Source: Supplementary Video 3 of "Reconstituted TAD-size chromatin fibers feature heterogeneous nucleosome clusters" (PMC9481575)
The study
The authors assemble long chromatin fibres in vitro, without cells, by salt dialysis of DNA with recombinant human histone octamers (HO). They examine single fibres by fluorescence microscopy, electron and atomic force microscopy, and magnetic tweezers.

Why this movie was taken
It is one of four movies of fibres on lambda-phage DNA (about 48.5 kbp) confined in nanofluidic channels, with two histone loadings and two channel sizes. By file order this one is HO:DNA ratio 0.5 (1.0 means one octamer per 197 bp) in the wider channel, called 125 nm in the paper and file name but 100 nm in the supplement's description. The DNA is stained with YOYO-1, shown in grey to white; histones are not labelled. Fibres were driven into the channels by electrophoresis before imaging. The image is the black central strip, with the channel apparently running left to right; the white areas with tick marks are empty plot frame. Movies were recorded at 2.5 frames/s; no clock is printed. Scale bar 2 µm.

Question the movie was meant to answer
How is the DNA of a partly histone-loaded fibre distributed along the channel, and does this change over time?

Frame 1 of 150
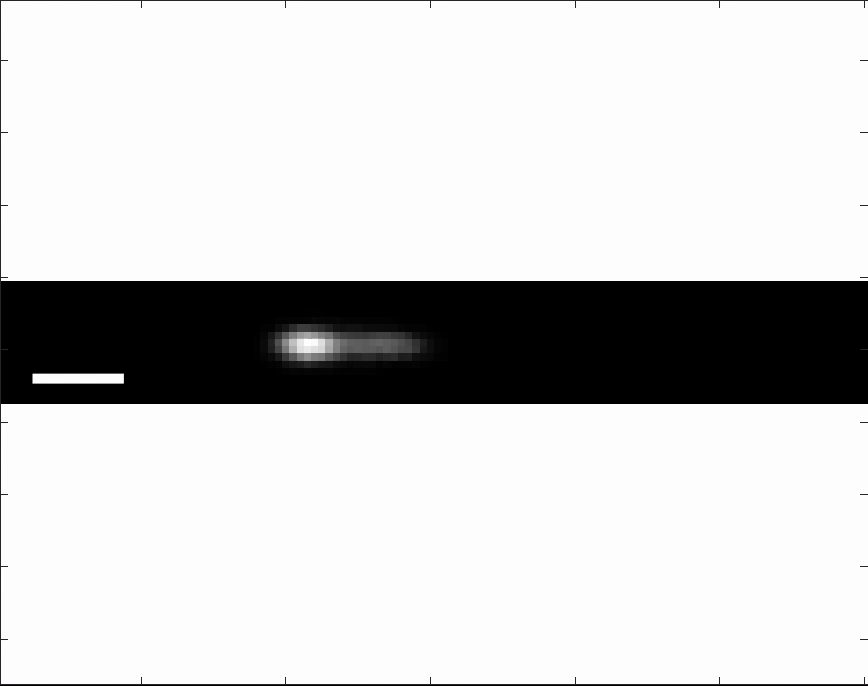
The system is a single chromatin fibre built from purified parts: one lambda DNA molecule, about 16 µm long when bare and straight, partly wrapped around histone octamers. Each octamer normally takes up about 147 bp in a nucleosome, so a ratio of 0.5 allows roughly 120 nucleosomes on this DNA and leaves well over half of it unwrapped. The channel stops the fibre from coiling freely and spreads it along one axis, where self-avoidance and stiffness favour extension while wrapping and nucleosome–nucleosome contacts favour compaction. With no cells, remodellers or ATP present, any movement should come from thermal motion, relaxation after electrophoretic loading, or contacts changing within the fibre.

At the start the fibre is already strongly shortened, spanning only about 3.5 µm, and its DNA is unevenly packed. One end carries a dense focus about 1 µm across, joined to a dimmer, fairly even segment of about 2 µm. The focus is probably a region where nucleosomes have clustered, with the dimmer segment more open and perhaps poorer in histones. Brightness is a weak guide to where the histones are, however, because intercalators including YOYO-1 largely stay out of nucleosomal DNA in nuclei (PMC6867626), so the signal is probably weighted toward unwrapped DNA. A fold or knot left by loading could also make the focus; bare DNA in nanochannels shows bright local folds too (PMC3057976). Whether the focus persists, moves or loosens over the coming frames will help separate these.

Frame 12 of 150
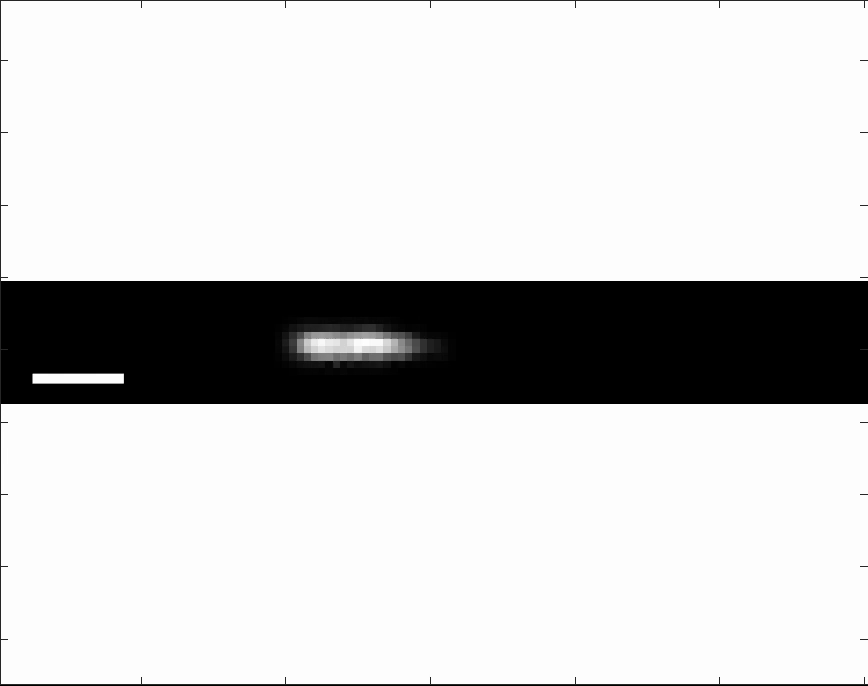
Over about 4 s the fibre evens out its DNA along the channel while staying close to its original length of just over 3 µm. Within the first second the end opposite the focus gained its own denser patch, which varied from frame to frame. The middle then filled in, and now two similar maxima about 1 µm apart share most of the YOYO-1 signal, with a faint tail beyond. Display brightness may be rescaled in each frame, so I trust the relative distribution more than absolute intensity.

The original focus is therefore not a rigid clump, which weakens my reading of it as a stable nucleosome cluster beside a histone-poor segment. Without remodellers, nucleosome sliding is known to be much slower than this, so the histones probably stay on their DNA while thermal motion shuffles loops and linkers. Weak, reversible nucleosome contacts or relaxation after loading could both contribute. A simple unfolding hairpin fits less well, since it should have lengthened the fibre.

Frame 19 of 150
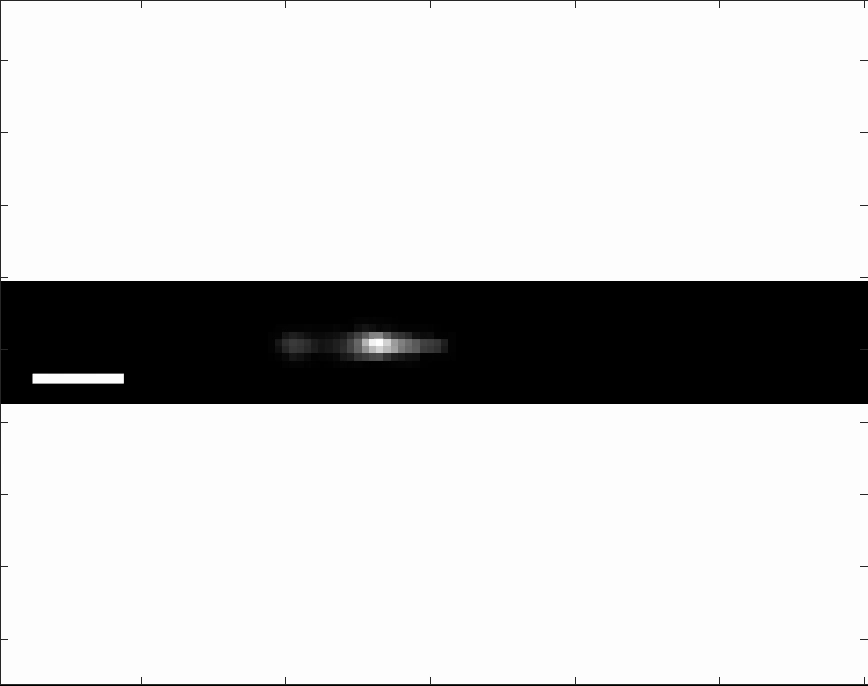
The fibre gathers its DNA back into one internal focus, so the even packing of the last note was only a passing state. Packing stayed fairly even for about 1 s. Within the next 0.8 s a thin stretch opened behind one end, separating an end patch from a denser body that first held two maxima, then one. In the last 0.4 s, YOYO-1 signal became concentrated in a focus under 1 µm across, just past mid-fibre and nearly 2 µm from the now faint end patch. The whole fibre still spans 3.5–4 µm, so DNA was redistributed within it without overall compaction. The fibre's image also narrowed across the channel in this last step, which a raised display cutoff would produce, so the sharpness of the focus and the faintness of the patch are probably exaggerated.

Renewed unevenness weakens my suggestion of simple relaxation after loading, which should keep smoothing the fibre. Loops probably collapse together and are held briefly by nucleosome contacts, drawing in slack from the neighbouring DNA; a transient backfold could look similar. The dim stretch is probably extended linker DNA, although a YOYO-1-induced break is possible. Rejoining of the end patch would argue against that.

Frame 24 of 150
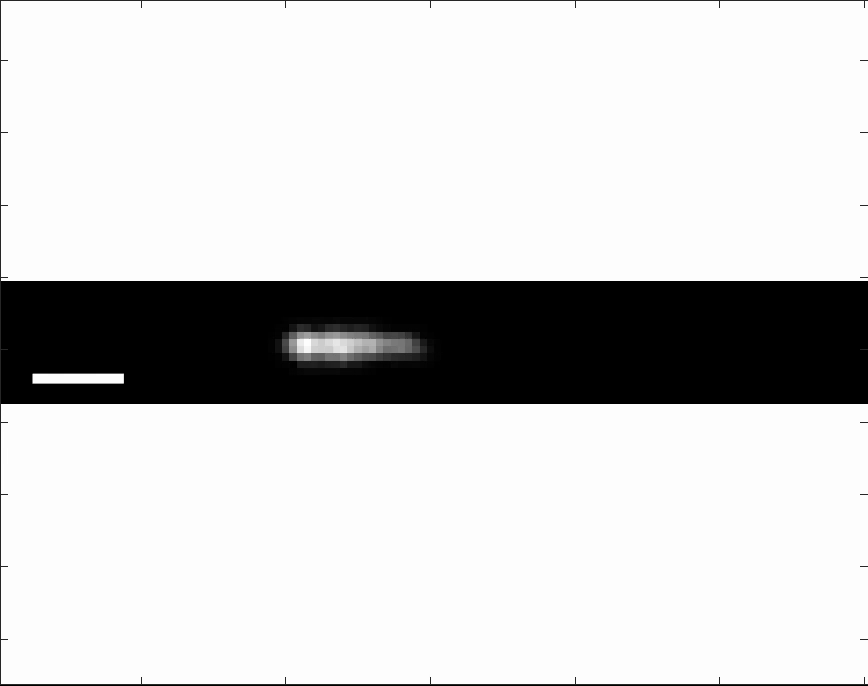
The fibre now reverses its internal collapse, and the stranded end patch regains DNA, so packing along the channel is reversible within about 2 s. The focus first held its place for about 0.8 s, while the end patch dropped from view and then reappeared about 0.3 µm closer, across a gap too dim to display. The fibre's image was at its narrowest across the channel in just these frames, so the patch was probably still there but below a raised display cutoff. The gap then filled with YOYO-1 signal, and over the last 0.8 s the focus dissolved while the densest packing shifted to the former patch end. The opposite end drew in slightly, leaving the fibre about 3.1 µm long.

The rejoining weakens my idea of a YOYO-1-induced break. A thin, extended linker probably kept the two parts connected, although separate fragments meeting in the channel could look similar. Contacts holding the focus probably let go, freeing slack that thermal motion and the linker's elastic recoil carried toward the depleted end. In other reconstituted fibres, single nucleosome stacking contacts last only micro- to milliseconds, and locked tetranucleosome states a few hundred milliseconds (PMC5770380), so a focus lasting a second or more would need many contacts acting together. An unwinding backfold remains possible.

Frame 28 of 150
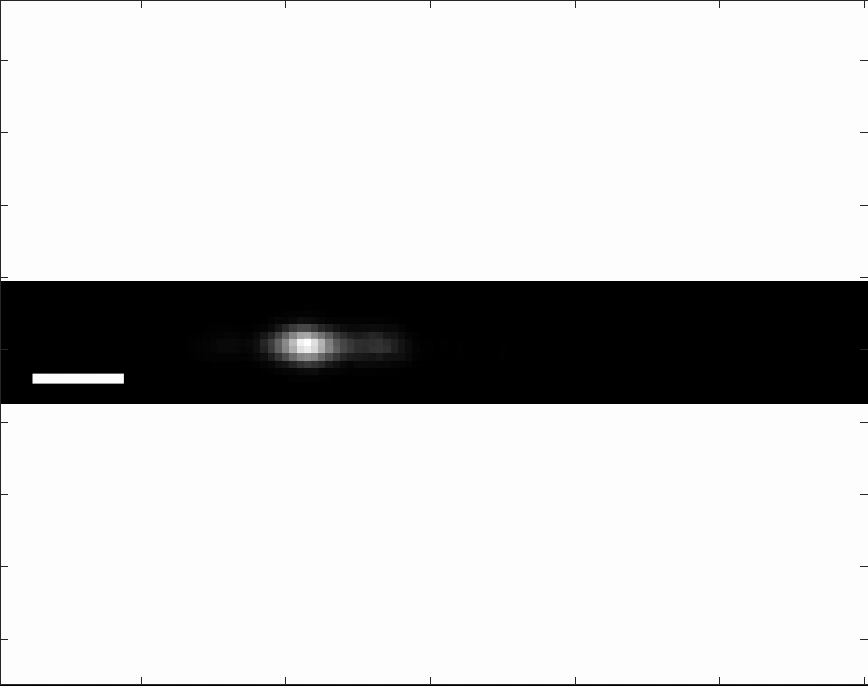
The fibre draws its DNA back into one focus, a second collapse within about 4 s of the first, which supports reversible compaction. The end maximum lost its dominance within 0.4 s, and one internal maximum took over. Over the next 1.2 s this maximum narrowed from about 1.6 to 1.1 µm and moved about 0.6 µm toward the former patch end, while the opposite segment dimmed relative to it and its tip drew in by roughly 0.3 µm. The image widened across the channel meanwhile, so a raised display cutoff did not produce this narrowing. The focus probably reels in slack from that segment through new nucleosome contacts, although a backfold could do the same.

Midway, a barely visible DNA patch, only about 3% as bright as the focus, showed about 2 µm beyond it, on the side that held the earlier patch but nearly 1.5 µm farther out. Faint signal now nearly bridges the gap, favouring a thin, extended fibre end over a separate fragment. Because the display cutoff looks lowest in these frames, this DNA may have been there before. It therefore does not mark the return of the earlier patch.

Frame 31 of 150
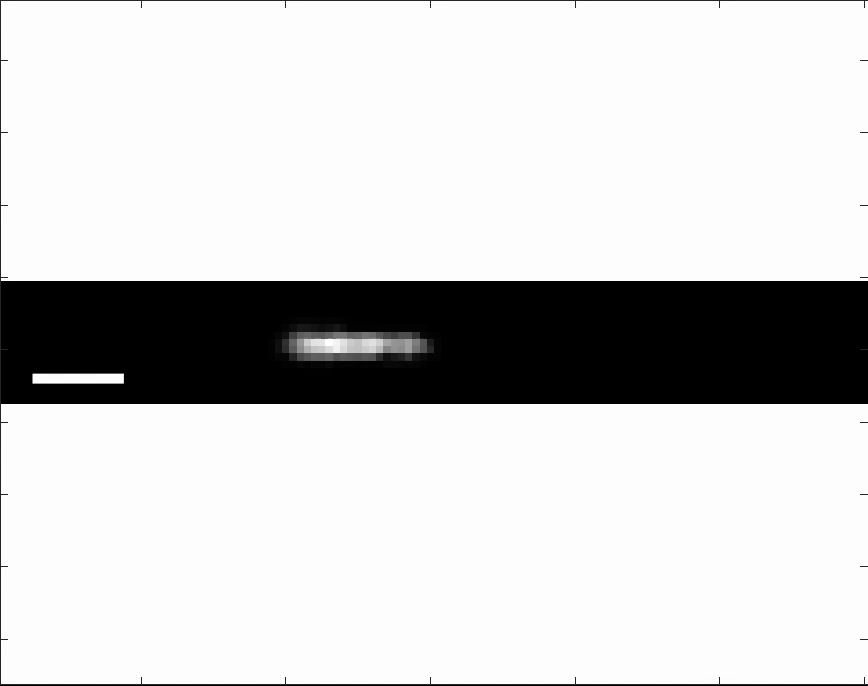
The fibre opens its focus again and returns DNA to the segment it had depleted, completing a second collapse-and-release cycle. That segment's tip moved out first, by about 0.4 µm within 0.4 s, while the focus stayed compact. The focus then broadened, and within the last 0.4 s it gave way to fairly even packing over about 3 µm, with weak maxima and a somewhat dimmer end.

The new maximum lies about 0.5 µm closer to the refilled segment, and the opposite edge of the main body drew in similarly. DNA therefore probably flowed into that segment as contacts within the focus let go, perhaps assisted by the tip's outward thermal motion. Such quick opening fits weak, cooperative nucleosome contacts, although an unwinding backfold could look similar.

The faint outlying patch vanished during this release. It may have been drawn into the body as a thin fibre end, but display cutoff could also hide it, so its connection remains unproven.

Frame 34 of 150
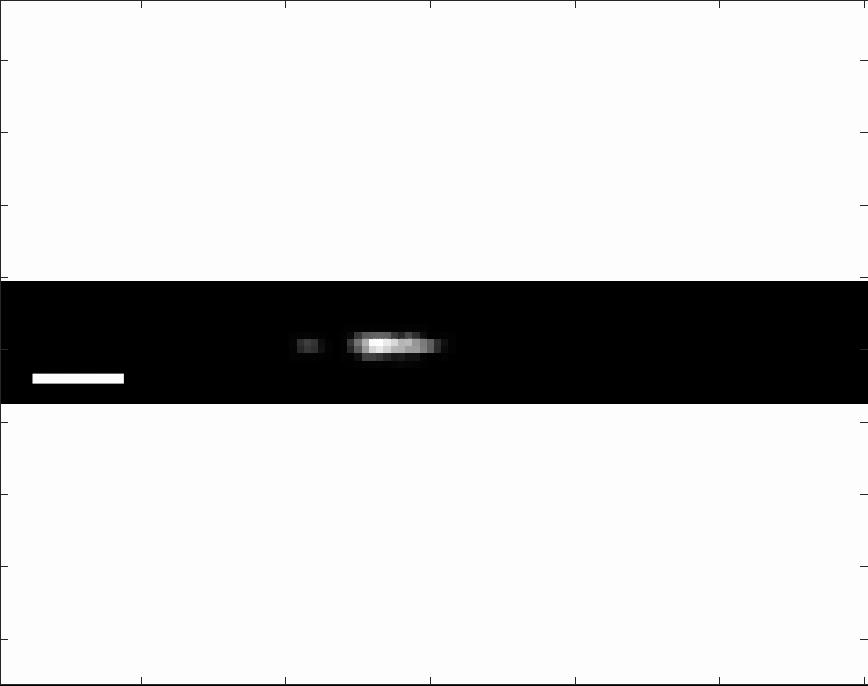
The fibre collapses a third time, within 0.4 s of opening. The end that had been most densely packed gives up most of its DNA to a new internal focus about 0.8 µm further in, leaving a small end patch behind. The outer tip barely moves and the fibre still spans a little over 3 µm, so DNA is again redistributed without overall shortening.

Dim YOYO-1 signal first joins patch and focus, then drops below view as the linker probably thins. This makes a connected, stretched fibre more likely than a separate fragment. The patch now sits about 1.5 µm from the focus, at the same place in the channel as the end patch of the first collapse. The same end of the fibre may gather there again, or the channel itself may favour that place.

In the last 0.4 s the focus broadens and the segment on its other side regains DNA. The patch looks fainter, but the fibre's image also narrows across the channel, so a raised display cutoff could account for that. Contacts in the focus are probably loosening and releasing slack to that side first. The irregular timing suits random nucleosome contacts, though thermal density fluctuations alone could contribute.

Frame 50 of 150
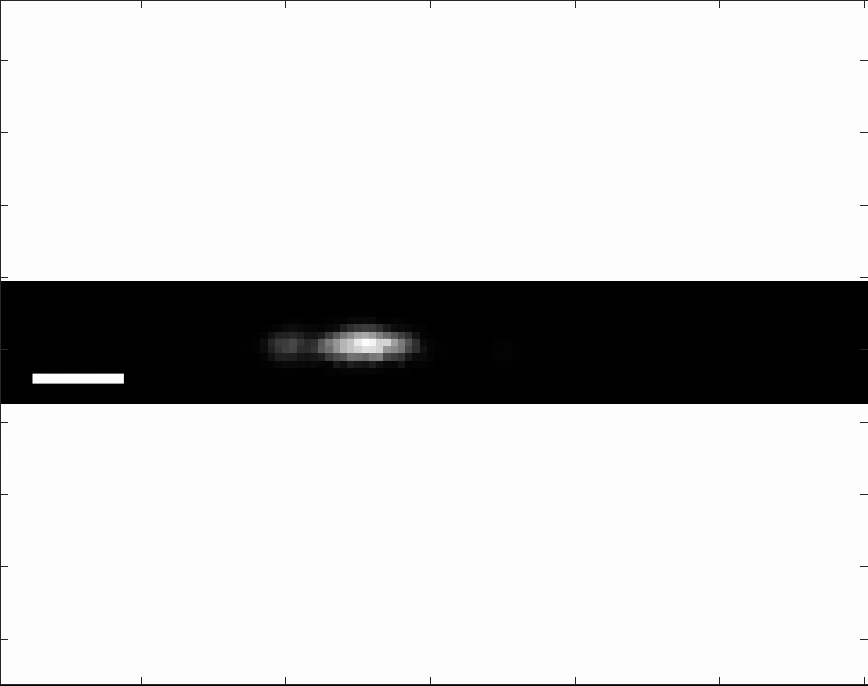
The fibre completes the release it had begun, then goes through a fourth collapse and partial release. DNA first returns to the end patch and refills the gap by 2 s. By 3.2 s most visible YOYO-1 signal sits in a 1.5 µm body, shrinking to about 1.1 µm in the next frame, whose focus has moved about 0.9 µm away from the patch. The fibre's image narrows across the channel at the same time, so a raised display cutoff probably exaggerates this shortening.

The patch reappears near its old position by 4.4 s, about 2.2 µm from the focus, so it was probably there throughout, below view. The body then broadens to about 2.2 µm and dim DNA rejoins it to the patch, probably as nucleosome contacts let go, though thermal fluctuation could contribute. Both fibre ends finish about 0.5 µm farther toward the patch side, which suggests that the whole molecule also diffuses along the channel.

A barely visible spot about 3 µm beyond the focus, on the opposite side, could be a stretched end, a fragment or background.

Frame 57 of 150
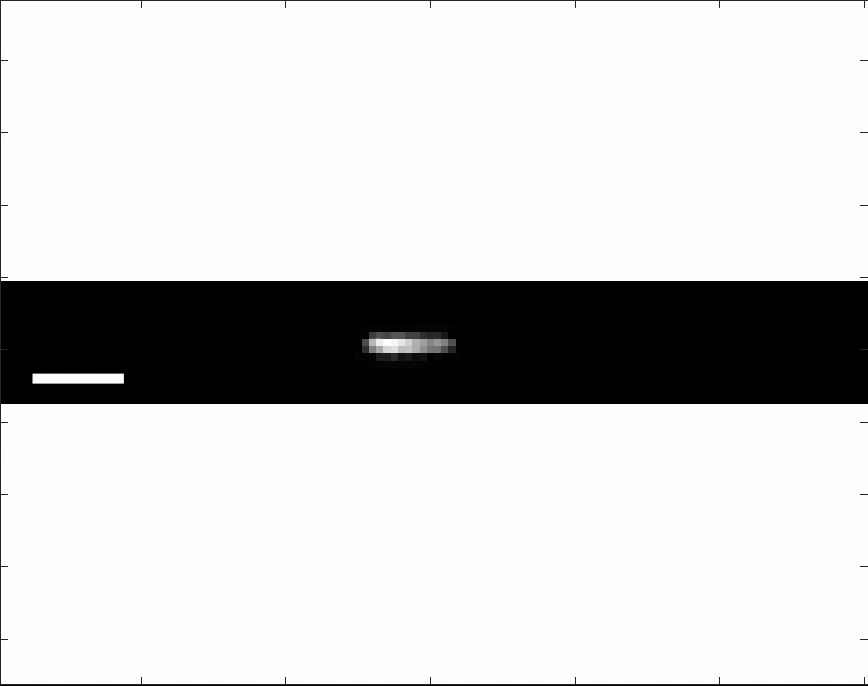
The fibre releases and then collapses a fifth time, and its DNA shifts away from the patch side into a visible body of about 2 µm. DNA first refilled the gap and spread over 3.4–3.5 µm within about 1 s, completing the release. By 0.8 s later, most YOYO-1 signal lay in a focus about 1 µm across, with a faint patch left about 1.9 µm behind. The display cutoff looks low in these frames, so this collapse is probably real.

Over the last 0.8 s the focus moved about 0.6 µm farther from the patch. The opposite tip advanced about 0.7 µm first, then the trailing edge drew in by a similar distance. This stretch-then-follow motion suggests thermal diffusion of a flexible fibre, reversing its earlier drift, with nucleosome contacts probably holding the dense part together.

The patch has dropped from view. It may have been reeled in or remain on a thin linker; a YOYO-1-induced break is also possible. Signal narrowed across the channel too, so a raised display cutoff may account for both the loss of the patch and the retreat of the trailing edge. The tip's advance runs against that effect and is probably real.

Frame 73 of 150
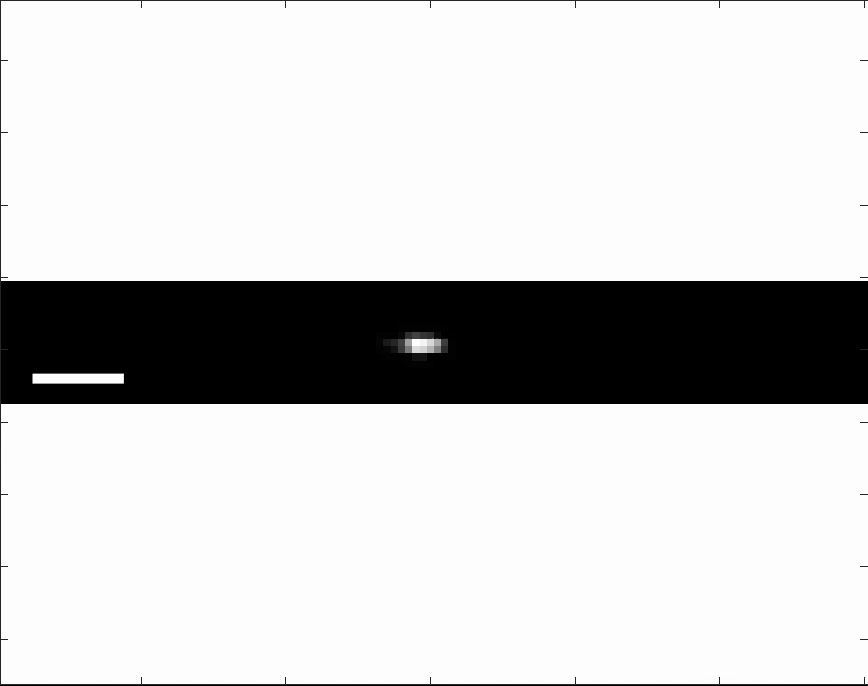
The fibre transfers its DNA from one end of its main body to the other, then gathers it there. The body held about 2 µm for over 2 s, sometimes with two maxima about 1 µm apart. By 3.6 s it had stretched to about 3.5 µm, reaching a dim patch behind the old focus. The far-end maximum took over within the next 0.8 s. The old focus end then drew in, leaving most visible YOYO-1 signal in a focus under 1 µm across with a dim tail. Nucleosome contacts probably broke at one end while others formed at the far end, pulling in slack, although thermal density fluctuations could start the switch. The final body, about 1.4 µm, is no shorter than in the fourth collapse, and its image is narrow across the channel, so dim DNA is probably hidden.

An outlying DNA patch appeared about 4 µm beyond the first focus and brightened for about 1 s. As it faded, a second patch appeared about 2.8 µm nearer the body, where the end patches of earlier collapses had stood. Both were faintly visible in one frame, so this looks like DNA gathering at two separate places and not one patch recoiling. With a dark gap of about 3 µm, the outer patch could be a cluster on a thin linker or a fragment, perhaps from a YOYO-1-induced break.

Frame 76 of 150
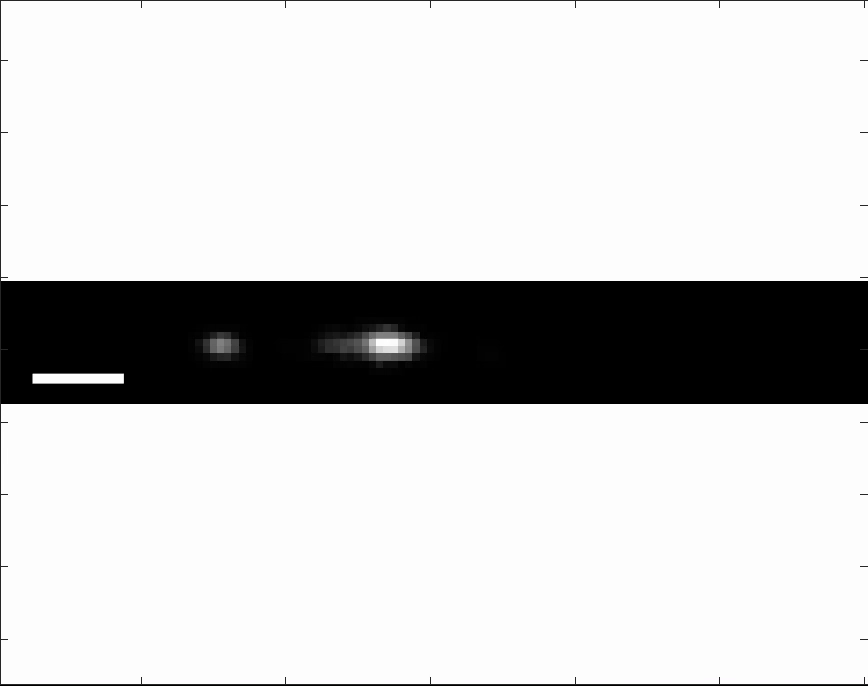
The fibre releases its latest collapse within 1.2 s, and DNA spreads out on the side facing the outlying patch. The body lengthens from about 1.4 to 2.4 µm as a dim tail grows toward the patch, and its focus moves about 0.7 µm the same way. Nucleosome contacts in the focus probably let go and free slack into the tail, although a loosening fold could look similar. The fibre's image also widens across the channel, so a falling display cutoff probably reveals part of this tail.

The outer patch reappears more than 4 µm from the focus, close to where it stood before. It then holds its place, while the body's approach cuts the separation to about 3.6 µm. It rises from barely visible to nearly half as bright as the focus, but a falling cutoff would give the same rise, so a gain of DNA is not shown. At its brightest it is clearly substantial DNA, with only very faint signal in the gap. One fibre joined by a thin linker still fits, and so does a separate fragment.

The extreme shortening I reported was probably overstated, because DNA outside that bright focus could have lain below the display cutoff.

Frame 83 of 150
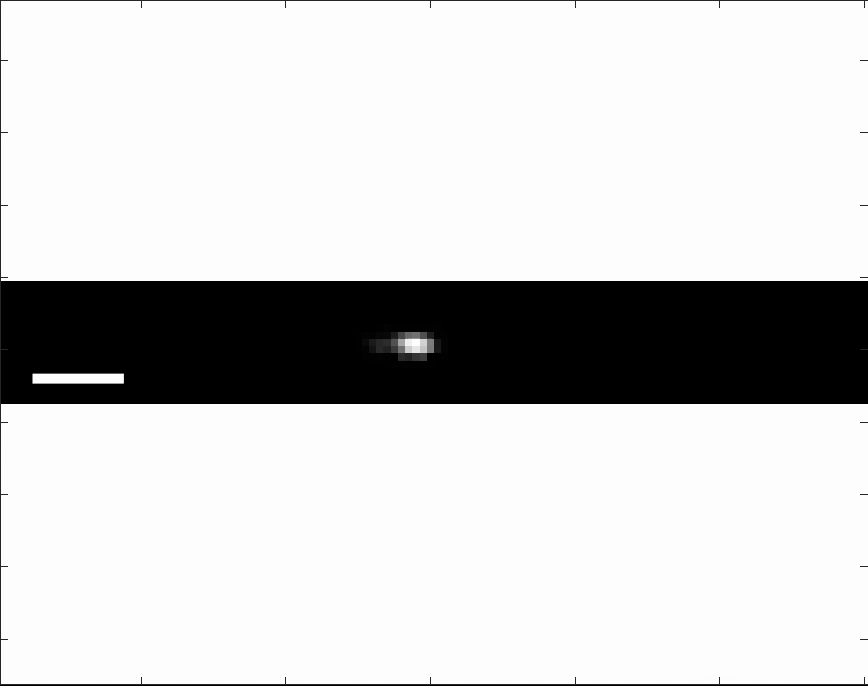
The fibre first loosens further, then condenses again, leaving part of its tail behind as a new patch. Over the first 1.2 s the body's tail lengthens toward the outer patch, stretching the body to about 3 µm and cutting the dark gap to under 1 µm, while the patch dims. Contacts are probably still letting slack into the tail.

In the next 0.4 s a second maximum forms within the tail, still joined to the focus by continuous YOYO-1 signal, and the outer patch drops from view. The focus then moves about 0.7 µm away while this maximum stays put, so within another 0.4 s it stands as a patch 2.3 µm behind the focus. The patch therefore condensed from the tail; the outer patch did not travel inward. It lies where the end patches of earlier collapses stood, so the fibre or the channel probably favours DNA at that place.

The patch then fades within 0.8 s without approaching further, while the body shrinks to about 1.5 µm. New nucleosome contacts probably draw DNA into the focus, although a bright focus could push the patch below the display cutoff.

